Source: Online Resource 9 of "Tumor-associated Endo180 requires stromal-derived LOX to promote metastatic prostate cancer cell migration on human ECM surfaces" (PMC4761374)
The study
The authors seed human metastatic prostate cancer cell lines (PC3, VCaP, DU145) on different surfaces (tissue culture plastic, rat-tail type I collagen, and matrices laid down by human fibroblasts or bone osteoblasts), film them, and ask how the surface, the collagen receptor Endo180 and lysyl oxidase crosslinking of collagen affect their movement.

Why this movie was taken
It is one of twelve movies comparing the three lines on the four surfaces. It shows DU145 cells (from a brain metastasis) on extracellular matrix made over 10 days by human HCA2 dermal fibroblasts, which were then removed by freeze-thaw and detergent before the cancer cells were added. No treatment or knockdown is stated. Single panel, greyscale, apparently transmitted light with no fluorescent marker; the textured background is probably the matrix. Stated timing is 2 frames per hour for 24 h, but this file has only 22 frames, so the real interval or span is uncertain. No clock or scale bar is printed.

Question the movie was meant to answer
What shapes do the cells take on this matrix, and how do they move, relative to the surface and to each other?

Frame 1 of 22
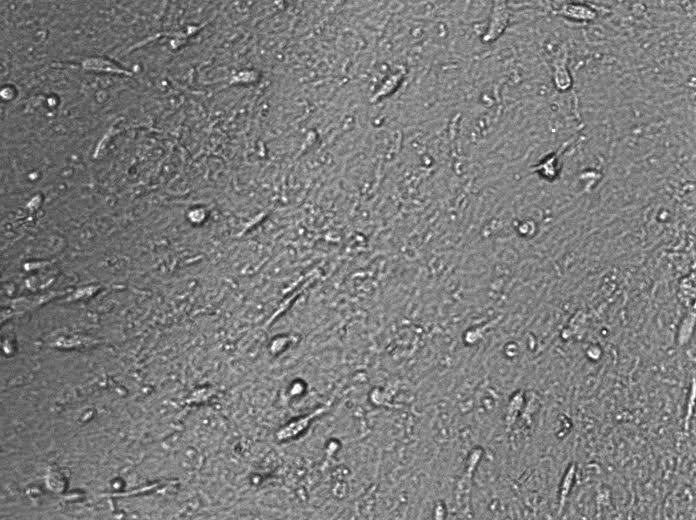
DU145 prostate cancer cells are sitting on a fibrous sheet left by dermal fibroblasts, and the test is whether this matrix dictates their shape and route. In other work, fibroblasts lay down fibronectin and collagen I in parallel bundles, and lysyl oxidase crosslinks and stiffens the collagen. A cancer cell grips such fibres through integrins, extends actin-driven protrusions and pulls its rear forward by actomyosin contraction; Endo180 binds and internalises collagen [PMC9033714]. Because each protrusion forms and keeps adhesions best along a fibre, cells tend to stretch along it, which is called contact guidance [PMC5662575]. On plastic, DU145 typically spread as flat epithelial cells and gather into islands.

Here the cells have already attached, mostly singly. About half are narrow spindles with one or two tapering processes. Neighbours share a long axis, oblique in the centre, nearer horizontal along the left side and steep at the lower right. The fine grain of the matrix turns the same way across the field, so the fibres are probably orienting the cells locally. About a third of the cells are compact and refractile: poorly spread, dividing or dying, which one frame cannot separate. A few others, several near the top right, are pale and flat, so spindles are not the only spread form. Some small granules and faint strands may be fibroblast remnants. Few cells touch, so matrix contact probably outweighs cell–cell contact for now. Whether the spindles migrate along their axes remains to be seen.

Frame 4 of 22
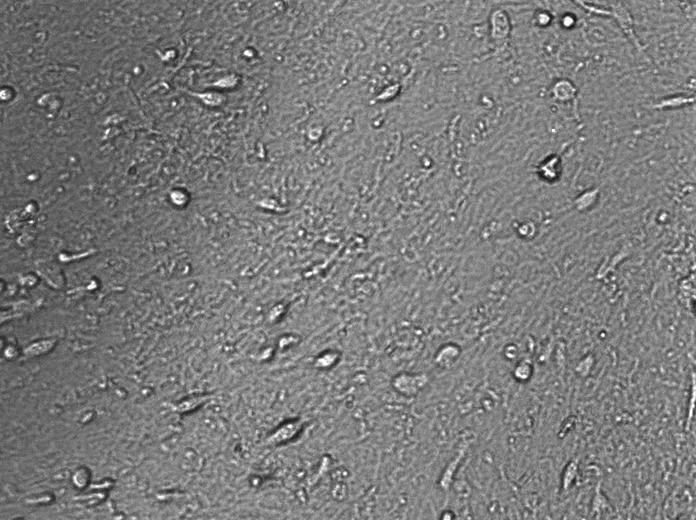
The cells are alternating between stretching and shortening, so the spindle is a temporary phase of movement. Near the upper left, one spindle slides along its own axis with its biggest advance in the last step, ending beside a neighbour that has shifted only slightly toward it. In the centre, a very thin spindle holds its length, then is replaced by a short cell body with a fine trailing strand. Probably one end lost its adhesions and actomyosin pulled it in. A nearby oblique spindle shortens and then points across its old direction, so any fibre guidance is loose.

Some of the round cells noted earlier are alive: one drifts, then respreads as an elongated body. Near the top right, a spindle rounds up and becomes two bright round cells, most likely mitosis, with the pair lying roughly along the mother's former axis. Another round cell in the centre is replaced by two small bodies, possibly a second division. The star-shaped dark-edged object stays put and may be dead.

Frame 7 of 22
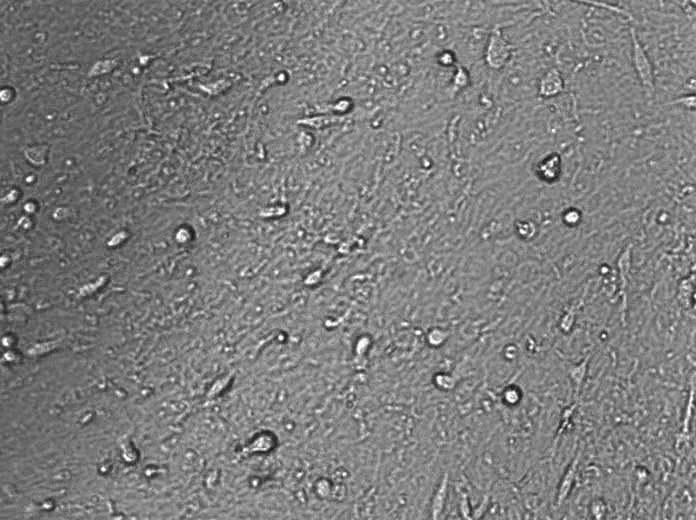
The cells reuse the same oblique tracks, and some make real progress along them. In the centre, the short-bodied cell stretches up the line of its earlier strand and slides more than two of its short body lengths along it, then shortens, regaining the end of the track it had given up. Probably the fibre fixes the axis of traction, while direction depends on which end's adhesions fail. The large dark-edged spindle nearby compacts, re-extends and compacts again with little net travel.

The fastest travellers are compact. The two round bodies born near the top right do not respread where they formed; staying close together, they cross roughly seven of their own diameters toward the upper centre, brushing a pale flat cell. Weak adhesion with cortical contraction could drive this, though passive drift is possible. Near the upper left, one of the paired spindles leaves its neighbour and crosses several body widths; another, apparently arriving from the opposite direction, meets it without forming an island. Spindles on the right lie much steeper than those in the centre, supporting local rather than global guidance.

The two small central bodies separate along an oblique axis, strengthening the case for a second division. Right of centre, below the unmoving star-shaped object, a tapered cell compacts and stays round, perhaps entering mitosis.

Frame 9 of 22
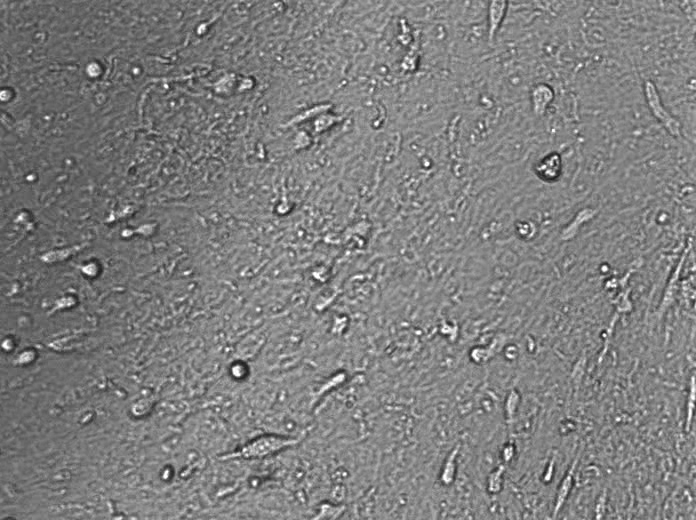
Loss of spread shape does not stop these cells from moving. Left of centre, what is probably one compact, refractile cell shifts several body widths toward the left margin over both steps, showing only a short taper at the end. It may be keeping a few weak adhesions while cortical actomyosin drives it, though passive rolling is possible. The large dark-edged spindle instead re-extends processes from both ends with little net travel, as if opposing adhesions pull against each other. The oblique spindle above it holds, then is replaced by a round cell near its upper end, through retraction or mitotic entry.

Below the star-shaped object, the round cell becomes two bright bodies, supporting mitosis, but then one elongated outline lies there; two daughters spreading end to end or one cell respreading both fit. At the upper right, a steep spindle slides along its axis, consistent with guidance, mostly in the last step. The upper-central pair stays side by side, now touching a third cell, so contacts can persist in small groups.

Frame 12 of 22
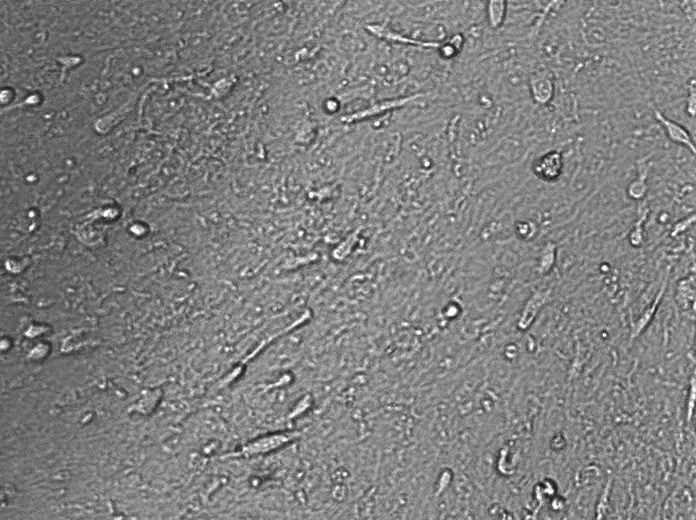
The cells are releasing and rebuilding adhesions faster than they travel, and rounding is often reversible. Left of centre, the cell that had just rounded where the upper oblique spindle lay keeps its place for three frames, undivided, beside a faint oblique strand. In the last step, a dark-edged body and a very long process lie along that line instead. A single cell respreading on a fibre or two daughters leaving end to end would both fit, so mitosis is not excluded, and in either case the matrix probably sets the axis.

At the top, a steep spindle sends a long process down its own axis, then withdraws it in one step, presumably when the distal adhesions fail. In the lower centre, another oblique cell slides down its axis toward the large spindle, compacts there and tapers again without ever becoming round, as a cell dragging in its rear would.

The upper-central pair persists until the last step, when a round cell and a long spindle replace it. Its contact was therefore temporary, though one partner may be rounding for mitosis.

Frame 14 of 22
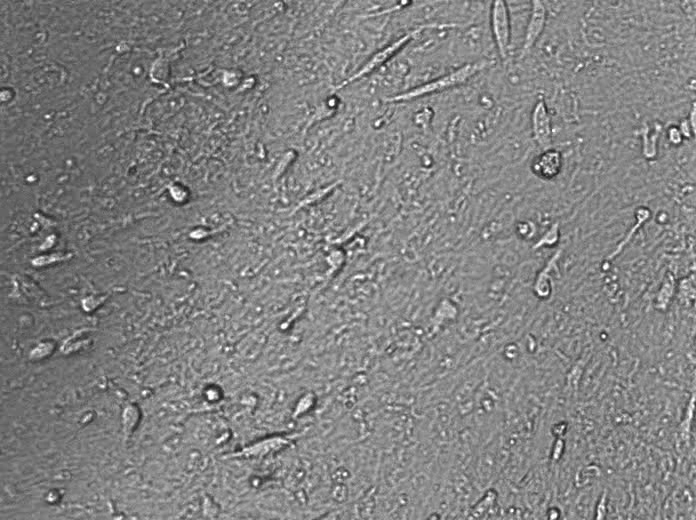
The cells are again reshaping, mostly along the local grain of the matrix, and some keep travelling while others only change grip. The long-process object left of centre resolves into two bodies: one stays at the lower end and rounds up, while the other moves up the oblique line. That favours two cells end to end over a single respreading cell, though a late arrival is possible.

Near the top, a long spindle slides along its axis in both steps, leaving behind the round cell it had lain beside. That cell stays small, round and undivided, weakening my suggestion of mitosis. Its upper neighbour shortens to a pale compact body, then apparently re-extends on a new axis, swung by nearly 50 degrees, which brings it within about 15 degrees of the sliding spindle. A cell that lets go and then finds the shared fibre direction would do this.

Right of centre, a bright round cell flattens in place without visible division, probably by rebuilding adhesions. Below the star-shaped object, two cells now lie roughly end to end, but the lower one has climbed there from farther down as a separate cell. They are therefore neighbours rather than clear sisters, which leaves the earlier division at this spot unproven. The large dark-edged spindle barely moves, so motility differs between cells on the same matrix.

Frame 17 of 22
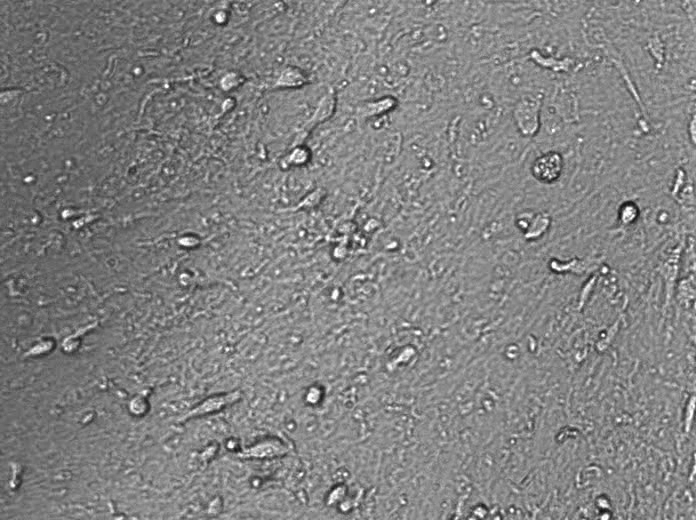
The cells are cycling between gripping and letting go, and opposite phases occur side by side on the same matrix. At lower left, a round cell flattens and lengthens over three steps into an oblique spindle without dividing, while the oblique cell nearby shortens and rounds. Local adhesion turnover and actomyosin tension in each cell therefore seem to set the phase, with the matrix supplying the axis.

At the top, one long spindle slides over the small round cell; two shorter bodies then replace them, suggesting that the round cell was alive and respread. The other spindle draws in its upper end by about a quarter, then in the last step collapses to about a third of its original length at its lower end, as expected if its upper adhesions failed.

Beside the unmoving star-shaped object, what is probably one spindle passes from above to below, then returns, again reversing along one track. To the right, another spindle shortens and becomes a bright round cell. In the centre, two oblique cells give way to small compact bodies lying among granules that are fixed to the matrix; rounding of those cells explains this more simply than fragmentation. Two neighbours at left stay paired, but no epithelial island forms.

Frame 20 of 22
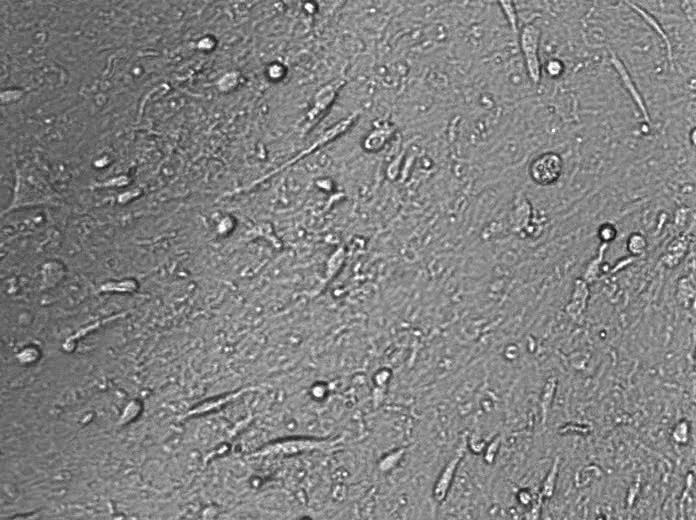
The cells still switch between compact and stretched states, and one of them very probably divides. In the upper centre, an oblique spindle rounds up within one step, becomes two small bright bodies in the next, and these then start to taper and part. The pair forms on an axis close to the mother's, as expected if matrix adhesions orient division.

The strongest stretching also follows the local oblique axis. Just above the dividing cell, a short spindle extends more than twofold in the last step, ending as a very long tapered process beside a nearly parallel neighbour. Actin-driven extension along a shared fibre direction would explain both. In the lower centre, the large dark-edged spindle starts plump and nearly doubles its length, mostly by drawing out one end, while the oblique cell beside it lengthens by about half with little travel.

In the upper centre, a pale spread cell becomes a bright round one and stays undivided, so early mitosis or detachment remains possible; the bright cell at right also stays round throughout.

A spindle now lies among the fixed granules of the central cluster. The left-hand pair part, touch and part again, so contact stays loose. At the left margin, a broad, thin triangular outline appears, perhaps another of the flatter cells also present near the top right.

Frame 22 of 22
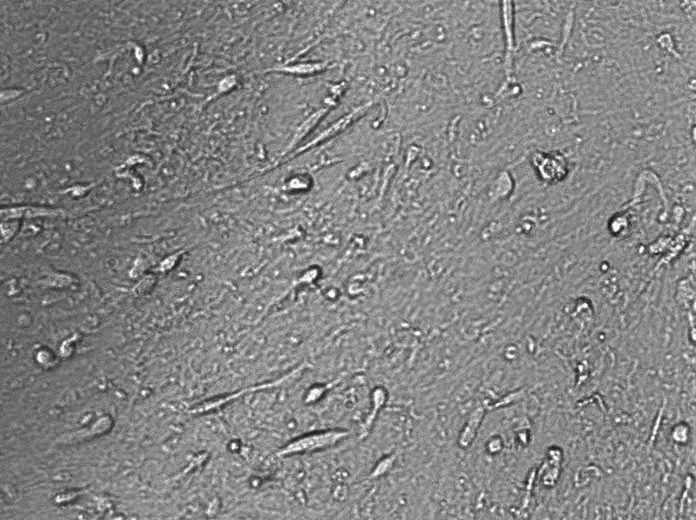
The cells end the movie still mixing fast shape change with modest travel, and the matrix axis shows most clearly in the upper centre. The very long spindle there shifts its thick body up its own line while a thin tail remains along the old path, as expected if the rear lets go slowly. Its shorter neighbour draws out over both steps until their lower tips converge, probably on a shared fibre tract.

In the lower centre, the oblique spindle lengthens while the large one below shortens after briefly touching an upright cell. The round cell above the large spindle flattens and tapers without dividing, making reversible detachment likelier than mitosis there. The bright cell at right, by contrast, is still round and undivided six frames after it rounded, too long for an easy mitosis, so it may be arrested, dying or simply detached.

The broad triangular outline at the left margin is gone and spindles lie there, so it was at most a temporary form. The star-shaped object stays put but turns from round and granular to jagged, after a pale cell lies against it, so it is not inert; a dying cell still fits. Contacts remain brief, without a stable epithelial island.

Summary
DU145 cells grip the fibroblast matrix, stretch along a local axis, then release and shorten. In other work, integrin adhesion, actin-driven protrusion and actomyosin contraction drive this cycle; none is labelled here. Times are approximate: 22 frames span about 10.5 h at the stated rate, or 24 h if the stated duration holds.

In frame 1 most cells are already attached singly, about half as spindles and a third compact. By frames 4–7 many have shortened or rounded, some slide along their axes, and two likely divisions give pairs of round bodies, one of which travels far while still compact. In frames 9–14 rounded cells respread, a very long process appears on an oblique line (frame 12), and small contacts form and break. In frames 15–17 neighbouring cells round and flatten in opposite phases. A further likely division follows in the upper centre (frames 17–19). By frames 20–22 the upper-central spindles reach great length side by side, and the large lower spindle, after many shape changes, has travelled little. Adhesion turnover probably sets each cell's phase, while the matrix biases its axis.

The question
The movie answers this largely. The cells alternate between narrow, often bipolar spindles and compact or round bodies, with a minority of pale, flat forms (frames 1, 7, 12, 22). They move mostly as individuals, often sliding and reversing along one line, and some compact cells travel too (frames 4–9). Elongated outlines follow the surface: their average axis turns from about 26 degrees above horizontal at left, through 38 in the centre, to 72 at right, and the static grain of the matrix turns the same way, though less steeply at right. The typical mismatch with the local grain is about 13–15 degrees, against 25 when locations are shuffled, which supports local contact guidance. Contacts are brief and no stable island forms. In the companion films DU145 form flat islands on plastic and on collagen, but are scattered spindles and round cells on osteoblast matrix, so cell-made matrix goes with the solitary form. Long gaps between frames make identities uncertain and single fibres are barely resolved, so alignment is shown but its molecular cause is not.

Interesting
First, cells reverse along one line, as in the centre by frame 7 and beside the star-shaped object by frame 17. The matrix may set the axis without fixing front and rear. I am moderately sure; imaging every few minutes with labelled collagen, fibronectin and a polarity reporter would test it.

Second, several cells round and respread without dividing, and compact cells travel: a probable daughter pair in frames 4–7 and a probable single cell in frames 7–9. This could be switching between strongly and weakly adhesive movement. I am fairly sure of reversible rounding, less of active travel. Nuclear and actin reporters, with ROCK or integrin inhibition, would separate it from mitosis and passive rolling.

Third, the star-shaped object withdraws its processes, becomes round and granular, swells by roughly a third, then turns jagged, without leaving its place (frames 1, 7, 12, 20, 22). It may be a slowly dying cell or a residual fibroblast. I am unsure; a caspase reporter, a membrane-integrity dye and prelabelled DU145 cells would decide.

